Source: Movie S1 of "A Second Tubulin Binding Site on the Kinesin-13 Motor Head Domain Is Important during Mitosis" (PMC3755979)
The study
The authors mutate a second tubulin binding site (Kin-Tub-2) on the head domain of the Drosophila melanogaster kinesin-13 KLP10A, and test the effects on purified microtubules and in dividing S2 cells.

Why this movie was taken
It is part of the in-vitro tests with purified proteins; there are no cells. Rhodamine-labelled, taxol-stabilised microtubules (white) are held on glass in a flow chamber by a rigor mutant of kinesin-1. Only the microtubules are fluorescent; KLP10A is not seen. Three panels, left to right: 'MT only', control solution without KLP10A; 'HD WT', 30 nM wild-type head domain; 'HD KT2M', 30 nM head domain with three Kin-Tub-2 lysines changed to alanine (K306A, K350A, K399A). Spinning-disc confocal, one frame every 10 s, 400 s in total, room temperature. The nucleotide used in this movie is not stated, and no scale bar is given.

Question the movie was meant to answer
Does the length of a microtubule change over time in each solution, and do the wild-type and mutant head domains differ?

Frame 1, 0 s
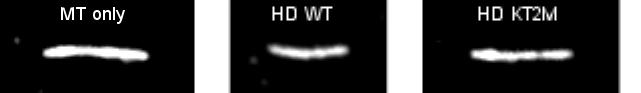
Each microtubule here is a hollow polymer of αβ-tubulin, and taxol strengthens its lattice so that it loses very little tubulin on its own. Rigor kinesin-1 grips the lattice without stepping or letting go, pinning the polymer to the glass so that any change in length should come from its ends or from breaks, not from gliding. Kinesin-13s do not walk. In other work, they reach microtubule ends, stabilise outward-curved protofilaments and use ATP hydrolysis in cycles of tubulin removal, which can overcome taxol. The KLP10A head contacts tubulin through its conventional motor face and through a second site, Kin-Tub-2. Replacing three lysines there with alanine removes positive charges that probably help it hold tubulin, so the test is whether shortening requires that contact.

At this first time point all three microtubules are continuous, with two distinct ends each. The wild-type one is somewhat shorter than the others, so each must be judged against its own starting length; a single frame cannot show whether it has already lost tubulin. Patchy rhodamine signal along the mutant-panel filament probably reflects uneven labelling or overlapping polymer rather than damage. Neither end reveals its polarity, and the unlabelled heads' binding cannot be seen.

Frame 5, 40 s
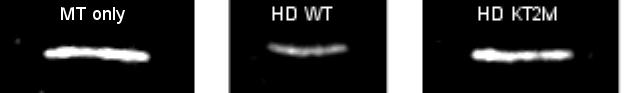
None of the three microtubules has yet shortened measurably: in 40 s each keeps both ends in place, so net tubulin loss at the ends is still too small to resolve, even with wild-type heads present. The still filaments also show that the rigor kinesin-1 is holding them without gliding.

The wild-type microtubule does change, losing signal steadily along its whole length while its ends barely move. End-by-end depolymerisation should instead erase the polymer inward from its tips. Heads stripping tubulin or protofilaments from along the lattice could thin it this way, but the small fluorescent specks beside it fade too, so bleaching or focus drift is at least as likely. The control and mutant microtubules stay bright, although their near-saturated signal could hide a similar loss. The early wild-type difference is therefore one of brightness, not length, and does not yet show that Kin-Tub-2 is needed for shortening.

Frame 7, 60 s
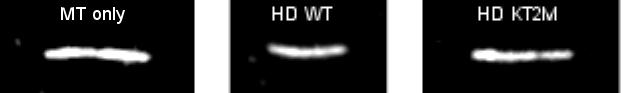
The wild-type microtubule has kept its tubulin: its signal falls further by 50 s, then returns along the whole length by 60 s with both ends in place. The specks beside it reappear too. Neither bleaching nor stripped protofilaments would reverse this way, and a lattice rebuilding evenly in 10 s is implausible, so the fading I described at 40 s was most likely focus drift, not thinning by the heads.

After a minute, no microtubule has clearly shortened. That does not mean the wild-type heads are idle. A light microscope resolves roughly a quarter of a micrometre, about 30 layers of tubulin dimers, so an end could lose several hundred dimers unnoticed. Heads at 30 nM may also need time to accumulate at the ends against taxol.

One end segment of the mutant-panel microtubule dims, but its tip holds, and a local focus change could explain that. Wild type and mutant remain indistinguishable by length.

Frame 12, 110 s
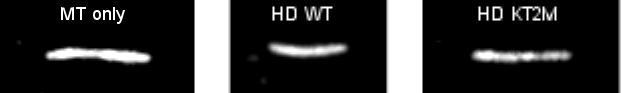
The wild-type microtubule may have begun to lose tubulin. After nearly two minutes, at about its starting brightness, it is roughly 3% shorter than at 0 s, while the control is within 1%. That is still at the limit of what a few hundred dimers at one end would produce, so a lag while heads collect at the ends remains possible, as does taxol holding protofilaments straight enough to resist bending. With the nucleotide unstated, it is also uncertain that ATP is driving the cycle.

The mutant-panel microtubule brightens only partly at 70 s in its previously dimmed outer segment, then loses signal along its length by 90–100 s. The whole-filament fall looks like focus, but the outer segment ends about a quarter dimmer than at the start while the main body is within about 10% of its starting signal. Mutant heads may therefore be stripping some protofilaments from that end while others still reach the tip, which has drawn in by about 2%. The weak spot along this polymer stays in place without widening. A break would expose two new ends for heads to attack, so a poorly labelled stretch or a join is more likely. Wild type and mutant remain indistinguishable by length.

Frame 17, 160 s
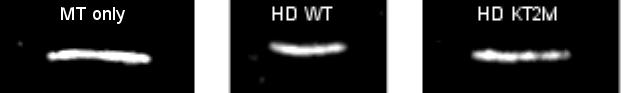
The wild-type microtubule is probably losing tubulin slowly. It shortens by about 2% over these 50 s and is now about 5% shorter than at the start at almost the same brightness, whereas the control has changed by 1–2%. Shortening at this pace suits a modest number of heads working at the ends against taxol. In other work the kinesin-13 motor domain alone can depolymerise microtubules, but a positively charged neck is needed for near full activity (PMC5916938); if this construct lacks the neck, slow removal at 30 nM is expected. The polymer keeps its gentle bend, as expected if rigor kinesin-1 pins it at several points.

The mutant-panel microtubule keeps its visible length to about 1%, but its outer segment stays thinner, at roughly three-quarters or less of the signal of the main body, which has recovered. The two began equally bright, so focus or bleaching would have to be very local to explain this. Mutant heads probably remove some protofilaments there before the tip itself retreats. The weak spot does not open, so the filament shows no severing. No difference caused by losing the Kin-Tub-2 lysines can be read yet.

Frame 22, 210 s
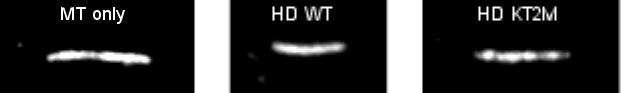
The wild-type microtubule is losing tubulin, mainly from one end. That end creeps inward in small steps that do not reverse, and the polymer shortens by about 4–5% in 50 s, to roughly 9% below its starting length, while the control keeps its length. The opposite tip hardly moves relative to specks on the same glass, so its small shift is mostly drift of the whole field. In other work kinesin-13 motor domains act at both ends (PMC9428548), so unequal loss could reflect polarity, a stronger local hold by rigor kinesin-1 or a better preserved tip; this movie cannot say which.

The mutant-panel microtubule loses tubulin too, about 4% of its length in the interval and about 8% in total. The tip opposite its previously dim segment fades into a faint taper from about 180 s, with its bright edge moving in. Mutant heads are probably peeling some protofilaments there while others remain, because the main body keeps its brightness. From about 200 s the lattice just inside the bright spot near that end thins as well, by about a third. The control dims mid-lattice without any KLP10A, so dimming alone is not evidence of depolymerisation; here the ends and one stretch fade selectively. Wild type and mutant are not yet clearly separated.

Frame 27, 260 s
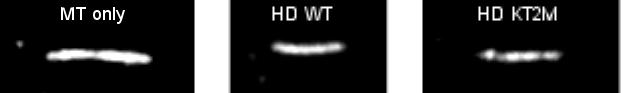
The mutant-panel microtubule is now clearly losing tubulin from its ends. One end retreats in two stages: the bright lattice pulls back by 220–230 s, leaving a faint tapered tip that is gone by 260 s. The other draws inward less and partly reappears. The fluorescent polymer is about 12% shorter over these 50 s, while the main body keeps its brightness, so general bleaching or focus loss does not explain it. Mutant heads probably still bend and release protofilaments, unevenly enough for a thin remnant to persist before it detaches. If so, contact through these three lysines is not strictly required for depolymerisation.

The lattice inside the bright spot also thins, to less than half the signal of the neighbouring body. In a structural model of kinesin-13s, protofilaments bend at ends because they lack full lateral contacts (PMC5916938); a lattice defect might offer a similar opening here.

The wild-type microtubule barely changes, ending within about 1% of its length at 210 s, so its loss slows but does not reverse; it remains about 10% shorter than at the start. One filament per condition cannot show that the mutant works faster, since taxol occupancy, lattice defects or head delivery may differ. The control keeps its length and its mid-lattice signal recovers, so that dimming was not tubulin loss.

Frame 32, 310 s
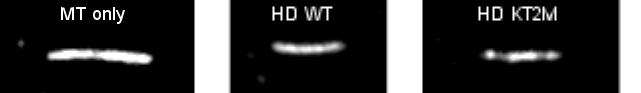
The mutant-panel microtubule goes on losing tubulin, but its end-shortening has slowed. The faint polymer outside the bright spot near one end draws back unevenly by about 4–5% of the filament's length, while the opposite end merely flickers. The steep loss before 260 s therefore was not sustained, perhaps because its thin tapered tip had already gone.

The lattice between that spot and the main body thins further, from under a half to about a third of the body's signal, falling mostly by 290–300 s. The adjacent body stays bright, so bleaching or focus drift is an unlikely cause. Mutant heads could be removing protofilaments at a lattice defect, leaving a thin bridge. The bridge stays continuous, so no severing is seen. The spot itself does not move; it is probably a tubulin clump or overlapping polymer held on the glass.

The wild-type microtubule changes by only about 1% in this interval, and the control keeps its length. Over five minutes the wild-type filament has nevertheless lost about 11% of its length, and the mutant-panel one about 23%. Both solutions support shortening, and this pair gives no sign that losing the lysines impairs it.

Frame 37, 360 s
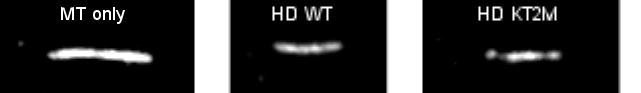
The wild-type microtubule resumes losing tubulin, now from both ends. Its tips move little until 340 s, then draw inward, leaving the polymer roughly 5% shorter than at 310 s and about 15% shorter than at the start; one control end recedes briefly but recovers. Removal from both ends suits a kinesin-13. The whole filament dims as the specks beside it fade, much as in the earlier focus drift, but when it was even dimmer at 40–50 s it still measured longer than now, so faint tips dropping below detection can explain only part of the change. Its lattice stays continuous.

The mutant-panel microtubule loses about 4% more outside its bright spot, mostly by 330 s, while its opposite end only flickers. The bridge inside the spot falls to about half its earlier signal and is barely detectable by 350–360 s, and the spot itself loses about a third of its brightness; the main body stays nearly as bright as before. Mutant heads are probably removing the remaining protofilaments there, and rigor kinesin-1 could hold the spot in place even after a break, but severing is unproven because a connection of a few protofilaments could escape detection. Both filaments shorten, so any effect of the lysines on rate is not visible as a loss of activity.

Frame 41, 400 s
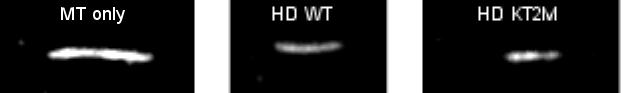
The mutant-panel microtubule loses its whole outer piece between 360 and 370 s: the bright spot and most of the faint bridge vanish in a single step, taking nearly a quarter of the filament's visible length. The neighbouring lattice stays bright and the spot does not return in the next 30 s, so neither focus nor bleaching explains it. The spot had been fading gradually, but most of its signal was still present one frame earlier; more probably the thinned bridge gave way and the fragment came off the glass, so the spot was not firmly held. The end left behind, at first with a faint stub, then draws in by about 4% more by 400 s, while the opposite end barely moves, consistent with mutant heads still removing tubulin.

The wild-type microtubule dims and shortens by only about 2% in this interval, and the control keeps its length. Overall the wild-type filament has lost about a sixth of its length. At 40 s it was just as dim but still near full length, so dimming does not account for this. Both heads therefore appear to shorten taxol-stabilised microtubules, and the three lysines look dispensable for depolymerisation, but with one filament each their relative activity cannot be judged.

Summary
Taxol stabilises these microtubules and rigor kinesin-1 pins them to the glass, so lost length should reflect tubulin leaving the ends or a fragment detaching. In other work, kinesin-13 heads bend end protofilaments and use ATP hydrolysis to complete the removal cycle, and curved tubulin bound by KLP10A has a disrupted taxol site (PMC5916938). The control keeps its length to within about 2% over 400 s, apart from a brief dip in its dimmest frames.

The wild-type microtubule shortens slowly: by about 3% at 110 s, 5% at 160 s, 9% at 210 s, 11% at 310 s and a sixth at 400 s. It is as bright at 160 s as at the start, and as dim at 40 s as at 400 s, yet about 16% longer at 40 s, so dimming does not explain the loss.

The mutant-panel microtubule first thins at its ends, then shortens: by about 8% at 210 s and 23% at 310 s. The lattice beside its bright spot thins from about 200 s, and the outer fragment disappears between 360 and 370 s. By 400 s nearly half its length is gone, about 18% of the starting length in that one step.

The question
The movie answers partly. Length stays nearly constant without KLP10A and decreases with either head domain, as comparing 0, 210 and 400 s in each panel shows. The mutant heads therefore probably still depolymerise microtubules, so the three Kin-Tub-2 lysines appear dispensable for this activity in vitro.

Whether the two heads differ in rate is not settled. To 210 s their fractional losses are similar. The mutant filament then loses more, mostly between 220 and 260 s and so before its fragment comes off; fragment loss widens the gap further. Each condition has one filament, polarity and scale are unknown, and the nucleotide is unstated. Many filaments would be needed to compare rates.

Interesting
First, the mutant-panel lattice thins internally before its outer piece vanishes, while the adjacent lattice stays bright. Heads may remove tubulin at a lattice defect, as well as at ends. I am fairly sure that a break occurred, but unsure that heads caused it. Counting breaks across many filaments with wild-type, mutant or no heads, and at deliberately induced defects, would test this.

Second, the wild-type filament shortens unevenly: judged against specks on the glass, one end accounts for roughly three-quarters of the loss. The mutant filament's two ends retreat by more similar amounts before the break. Polarity, local grip by rigor kinesin-1 or chance could produce this. Confidence is moderate for the asymmetry and low for any link to the lysines; polarity-marked microtubules would show each rate.

Third, mutant-panel ends thin before they retreat: one outer segment dims from about 60 s and keeps losing signal relative to the main body. Protofilaments probably leave unevenly, producing thin tapered tips. Confidence is moderate, because near-saturated signal could hide some loss in the body. Electron microscopy of ends, with fluorescent heads to measure occupancy and a no-ATP control, would distinguish these.

